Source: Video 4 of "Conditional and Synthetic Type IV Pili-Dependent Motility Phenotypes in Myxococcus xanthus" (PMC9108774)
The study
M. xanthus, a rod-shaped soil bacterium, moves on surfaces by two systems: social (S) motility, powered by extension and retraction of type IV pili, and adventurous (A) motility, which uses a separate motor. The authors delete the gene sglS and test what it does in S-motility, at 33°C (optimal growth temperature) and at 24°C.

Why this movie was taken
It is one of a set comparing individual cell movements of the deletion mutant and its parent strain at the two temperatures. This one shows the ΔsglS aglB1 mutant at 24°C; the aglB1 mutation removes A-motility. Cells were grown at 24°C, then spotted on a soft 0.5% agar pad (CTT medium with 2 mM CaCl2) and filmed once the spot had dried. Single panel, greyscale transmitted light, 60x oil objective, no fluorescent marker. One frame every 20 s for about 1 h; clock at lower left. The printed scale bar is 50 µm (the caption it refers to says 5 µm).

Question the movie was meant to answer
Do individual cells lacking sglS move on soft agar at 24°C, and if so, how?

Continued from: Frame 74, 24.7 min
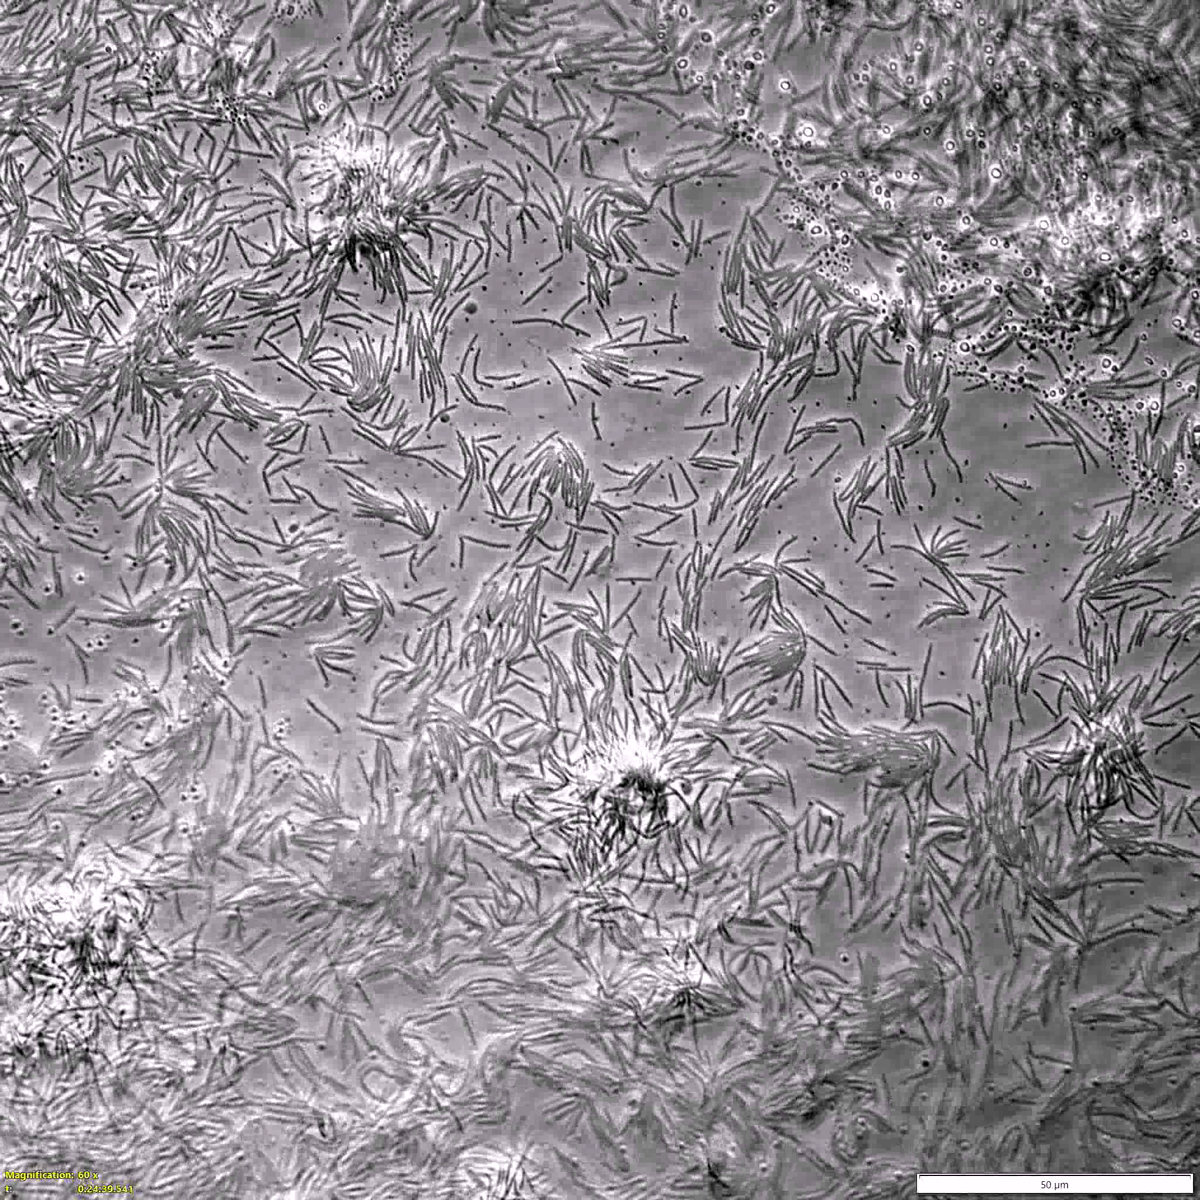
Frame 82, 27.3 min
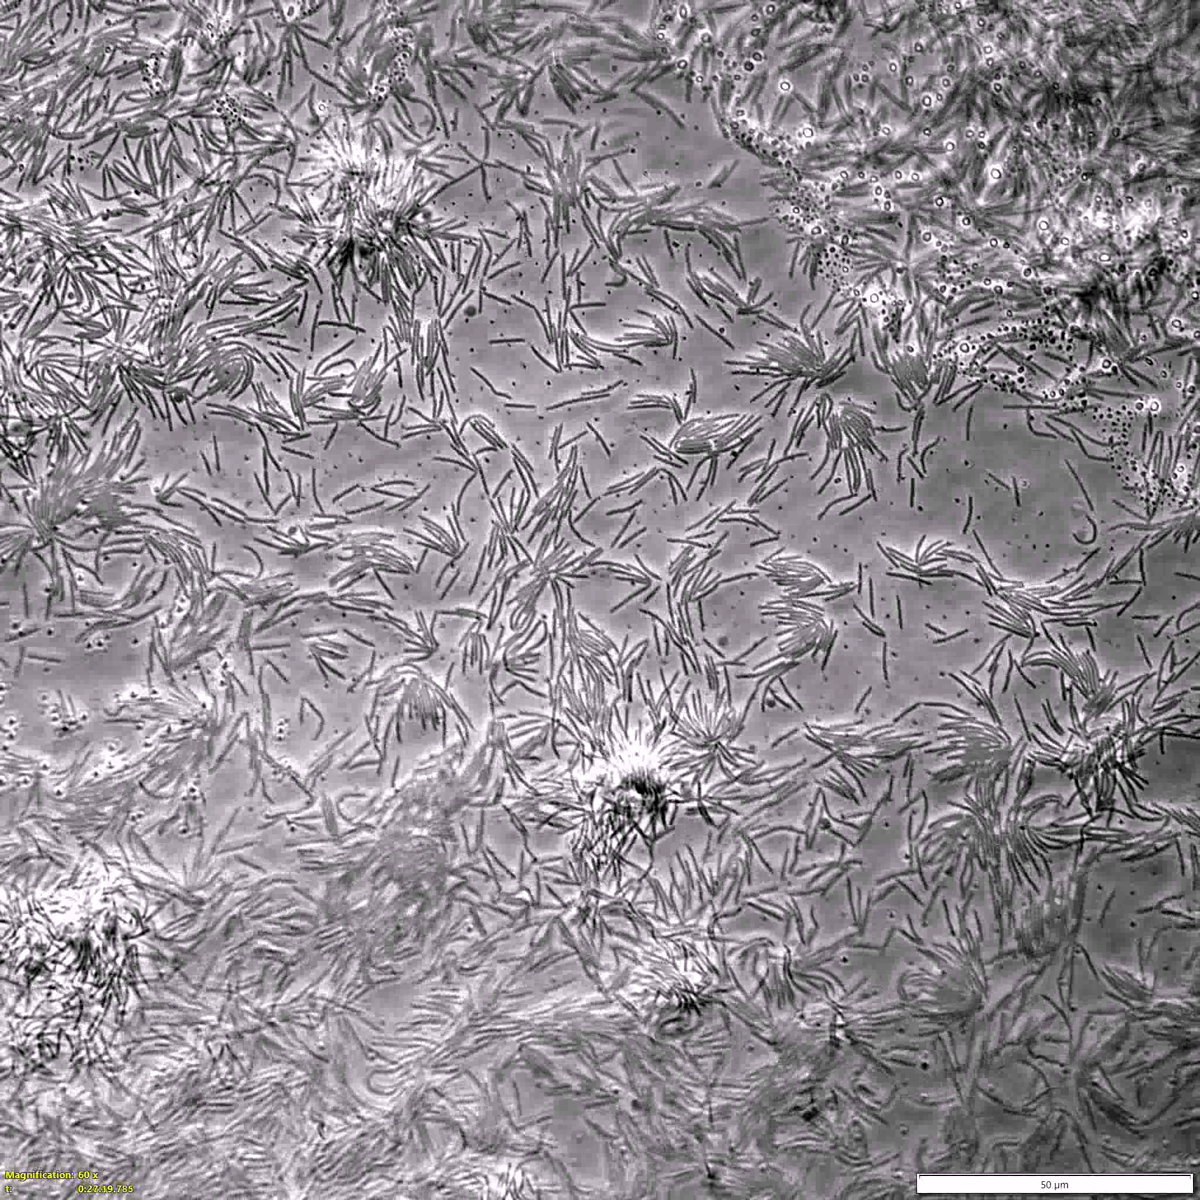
Cells lacking SglS now add to the raft left of the central heap instead of leaving it. The raft first spreads toward the lower-left heap, until about 26.0-26.3 min. Loose cells beside the central heap then align and close ranks, joining it by 27.0 min, so that by 27.3 min the raft is part of one slanting body very roughly 40 µm long. Its length comes mainly from recruitment, probably through pili catching nearby cells or exopolysaccharide, with crowding helping to align them. Just above, cells gather by 26.0 min into a comb-like arch that holds its place for over a minute.

Near the right-hand mass, short groups link into a wavy file by about 27.0 min, while the slanting stream nearby gives way to separate fans and a raft. At the left-hand mass, the star on the clearing side disperses and a fan spreads from a hub farther out. Streams thus join and break at the same time, as expected if contacts are local and reversible.

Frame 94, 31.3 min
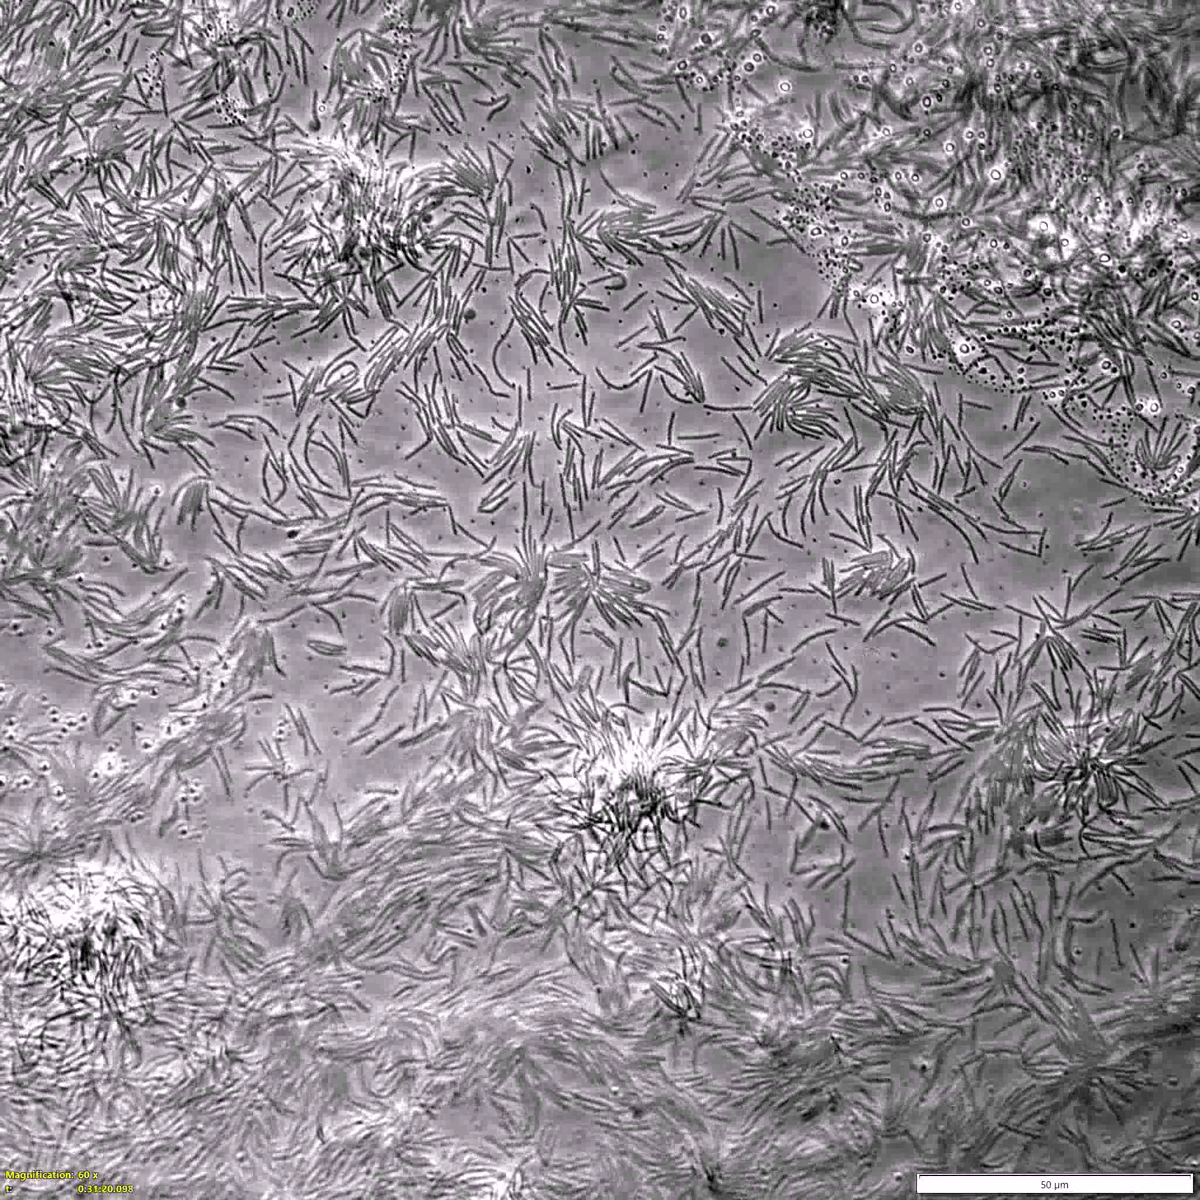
Cells lacking SglS now build new links along the edge of the upper-left heap and push into sparsely occupied agar. The curled raft beside that heap opens by about 28.7 min into a slanting bundle, which reaches the heap's underside by 29.3-30.0 min and then thins. From about 29.3 min, loose cells below the heap align into a second diagonal stream. Its cells were mostly already nearby, so reorientation and recruitment, probably through pilus contacts, contribute more than long-distance travel.

The wavy file near the right-hand mass shortens and breaks up, leaving a compact cluster by about 29.3-30.0 min that stays near its spot. Above it, neighbouring fans close into a whorled raft by 31.3 min. The comb-like arch has dispersed, so its pause was temporary.

The curved cell can still be picked out at its old spot until about 31.0 min; by 31.3 min a less bent cell lies there among others and is probably the same one. Neighbours had packed against it several minutes earlier without carrying it off, so lack of contact does not explain its stillness. It is more likely anchored or immotile.

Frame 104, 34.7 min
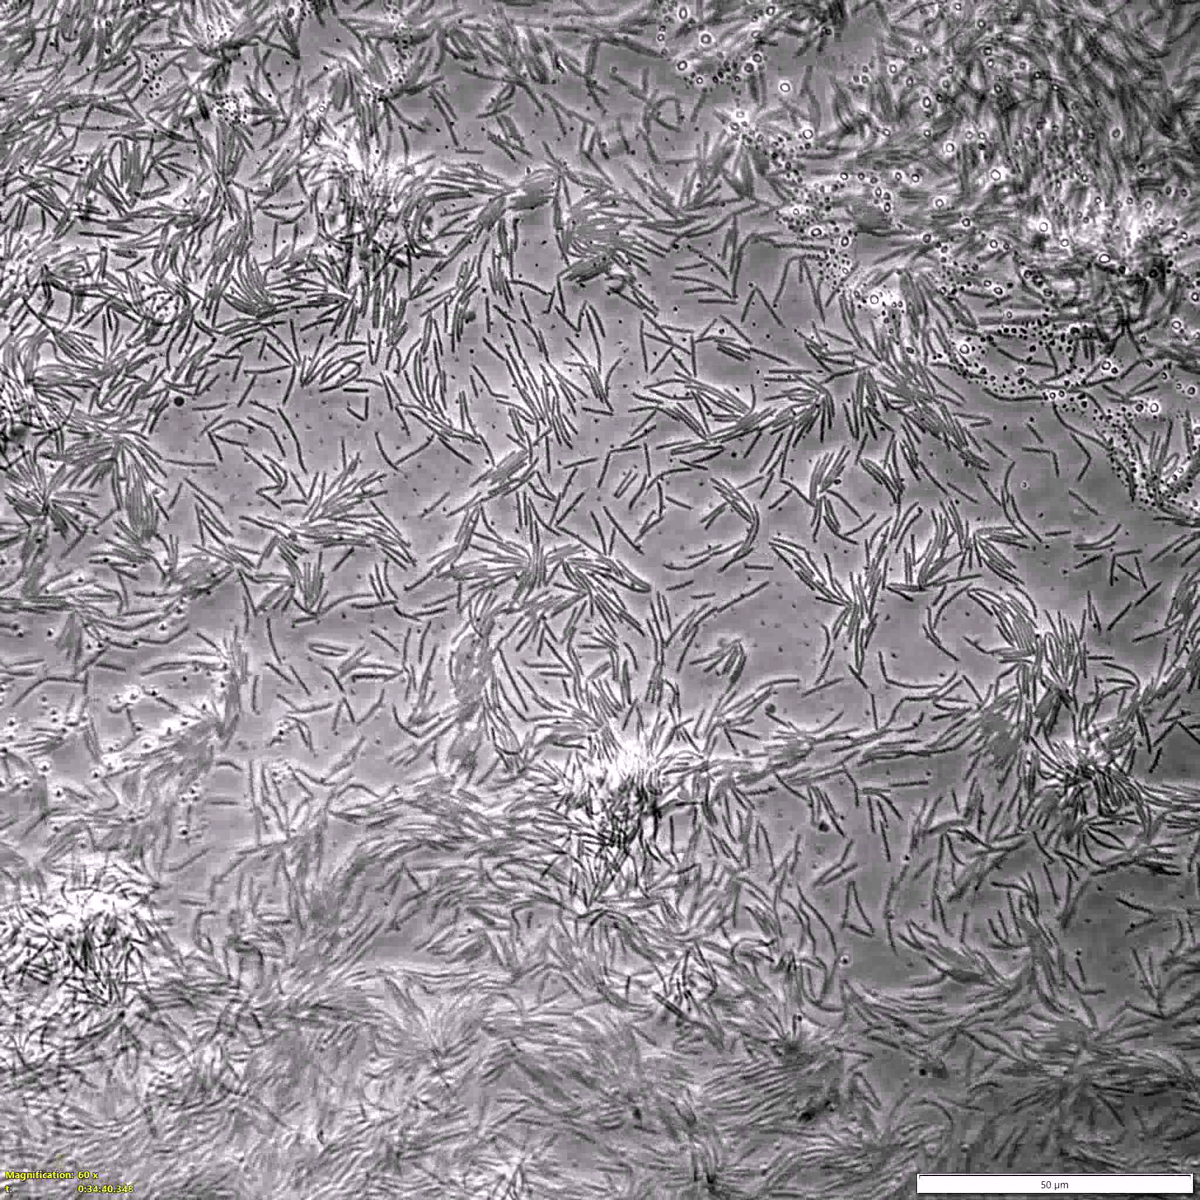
Cells lacking SglS now bridge two anchored heaps: short groups between the central heap and the right-hand heap close end to end, forming a nearly continuous narrow file very roughly 50 µm long by 33.7–34.7 min. Part of this line was already present, so recruitment and alignment build the bridge more than one stream travelling its whole length. Pili catching the cell or exopolysaccharide ahead would probably join the segments, although a wet or polymer-lined path could guide them too.

The whorled raft near the right-hand mass is already opening by about 32.3 min; part of it splits off toward the upper-left side while the rest sends a tapering stream into the clearing by 33.0–34.7 min. The compact cluster below it gives way to a forked group. At the upper-left heap, the slanting bundle loosens from about 33.0 min as another stream extends from the heap's clearing side toward a neighbouring raft. Loose cells below gather into a star by 33.7 min, then spread into a fan by 34.7 min. Local exchange therefore remains vigorous after half an hour at 24°C.

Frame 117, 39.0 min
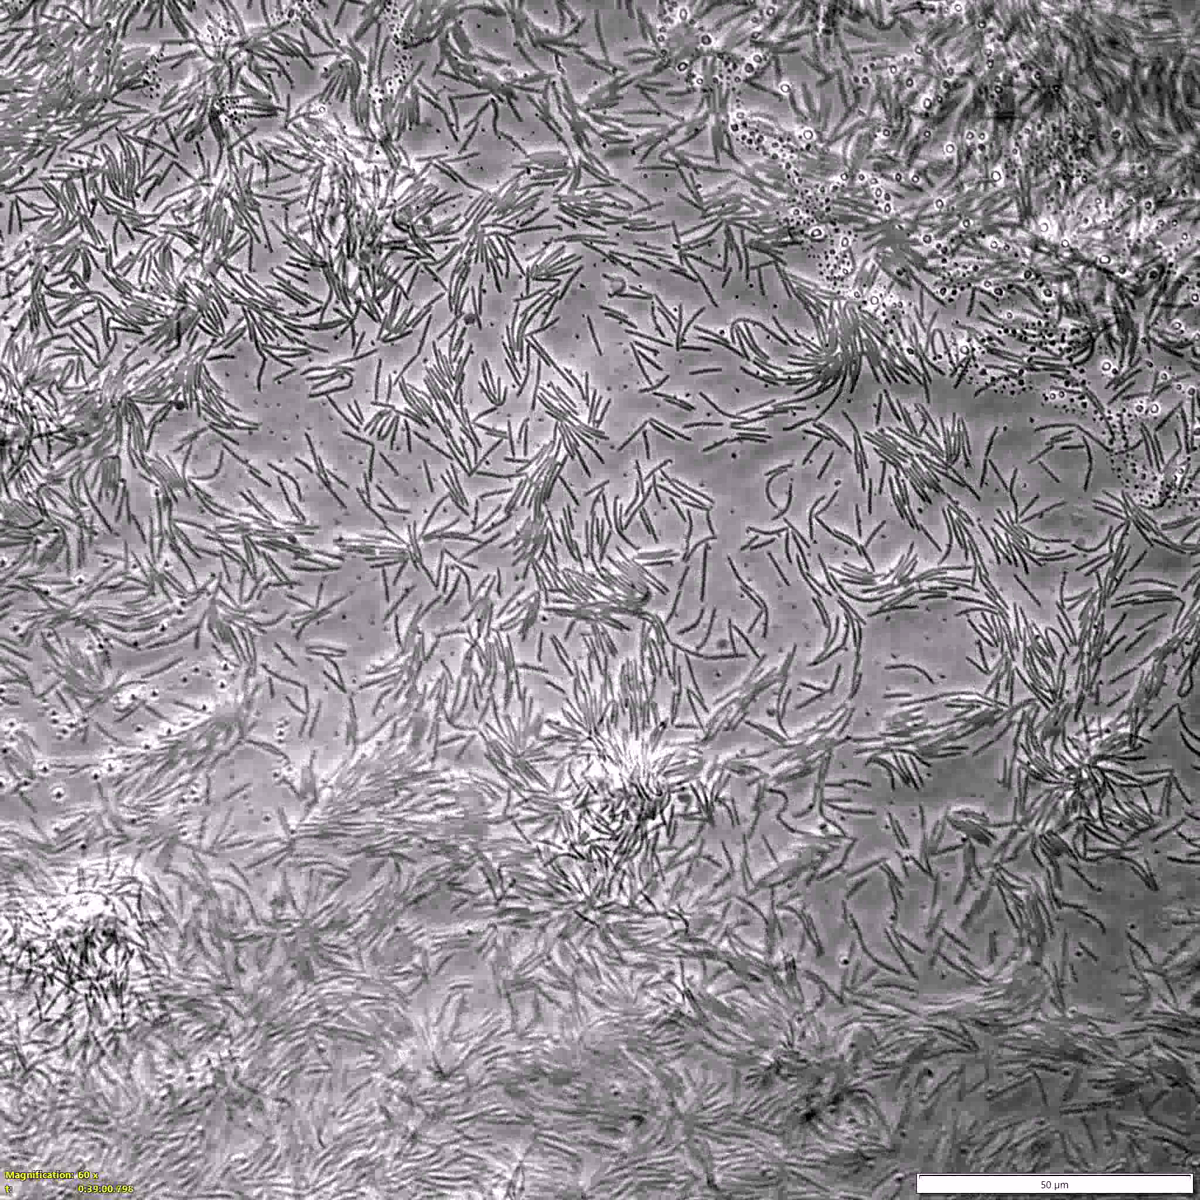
Cells lacking SglS now gather against the right-hand mass while nearby groups peel away. The fans at that margin draw together from about 36.0 min, and by 37.0-38.3 min their cells curve into a dense sheaf converging on the mass edge. By 39.0 min the sheaf is tighter, with a thin trail of cells reaching back into the clearing. Poles pulling toward shared neighbours or exopolysaccharide at the margin would probably produce this convergence, though trapping against the packed mass could help hold it. Cells on its other side separate as a loose raft deeper in the clearing.

The bridge between the central and right-hand heaps lasts until about 37.7 min, then loosens near its middle, leaving a thicker bundle toward the right-hand heap: longer-lived than many earlier links, but still reversible. The dense rafts beside the upper-left heap and above the central heap also loosen, while the forked group in the clearing re-forms as a curved fan. Remodelling continues with no clear loss of activity.

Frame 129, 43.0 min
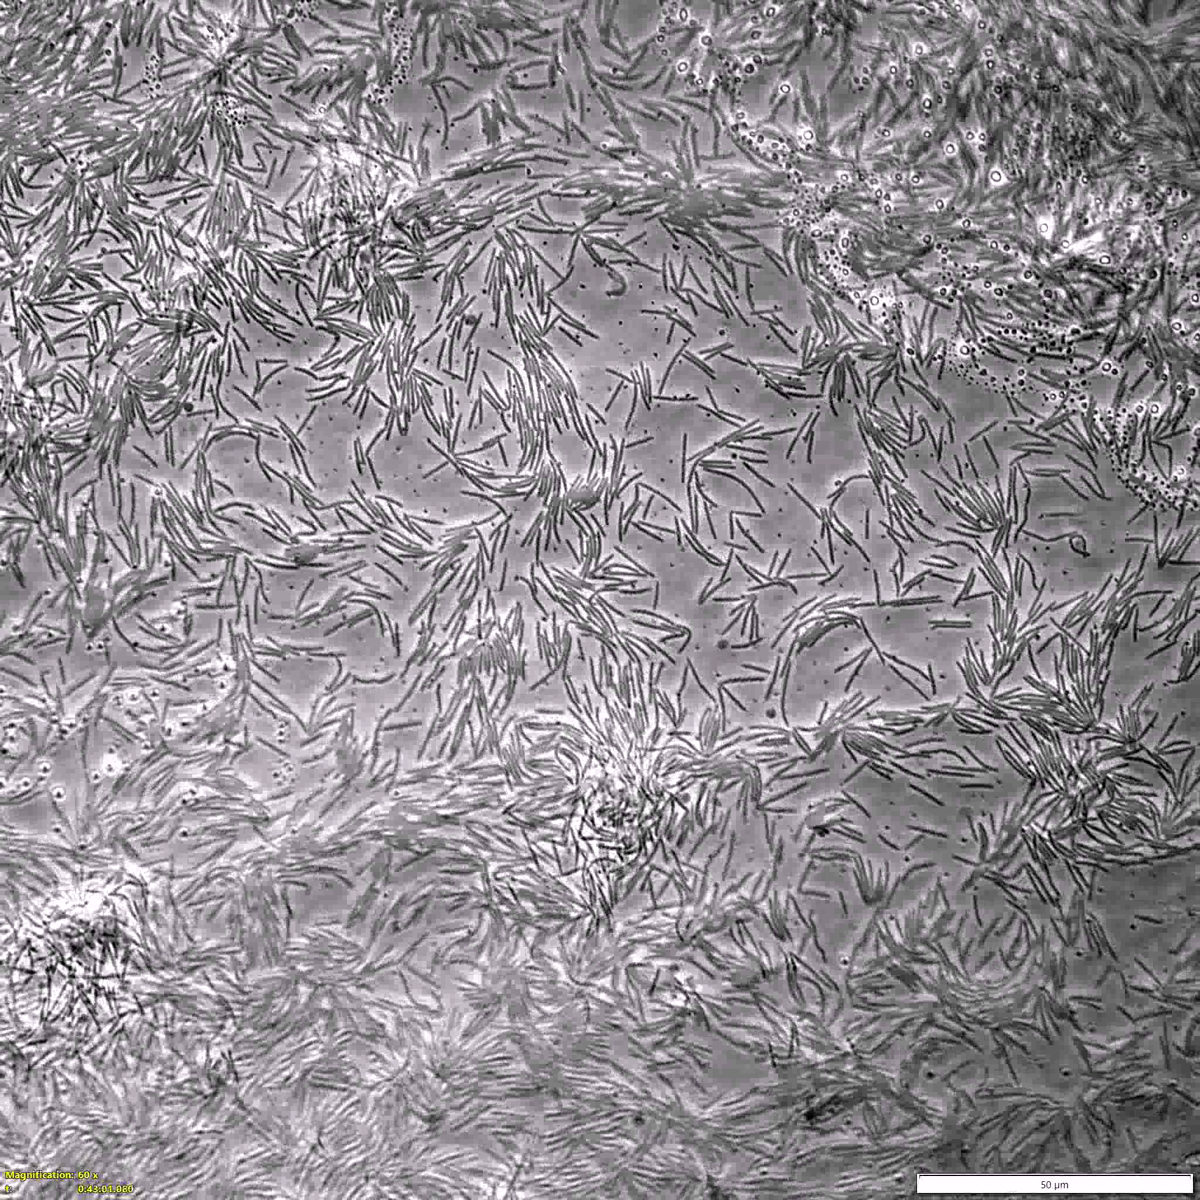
Cells lacking SglS now break up the sheaf at the right-hand mass while joining that mass to the upper-left heap above the clearing. The sheaf thins from about 40.3 min and by 41.0 min is mostly separate fans, so trapping against the packed margin did not hold it. Along the top of the clearing, loose groups align and pack into a nearly continuous band very roughly 65 µm long by 42.3–43.0 min, probably through local recruitment by pilus contacts.

Below this band, short groups close into a dense bundle by 40.3 min. Its lower end broadens into a side-by-side block by 42.3 min, then draws out toward a tuft below. The bridge between the central and right-hand heaps also re-forms along much the same line, which gives some weight to a wet or polymer-lined path. A hooked cell beneath the band stays at its spot while neighbours move, again arguing against flow; it may be immotile or lack a usable contact.

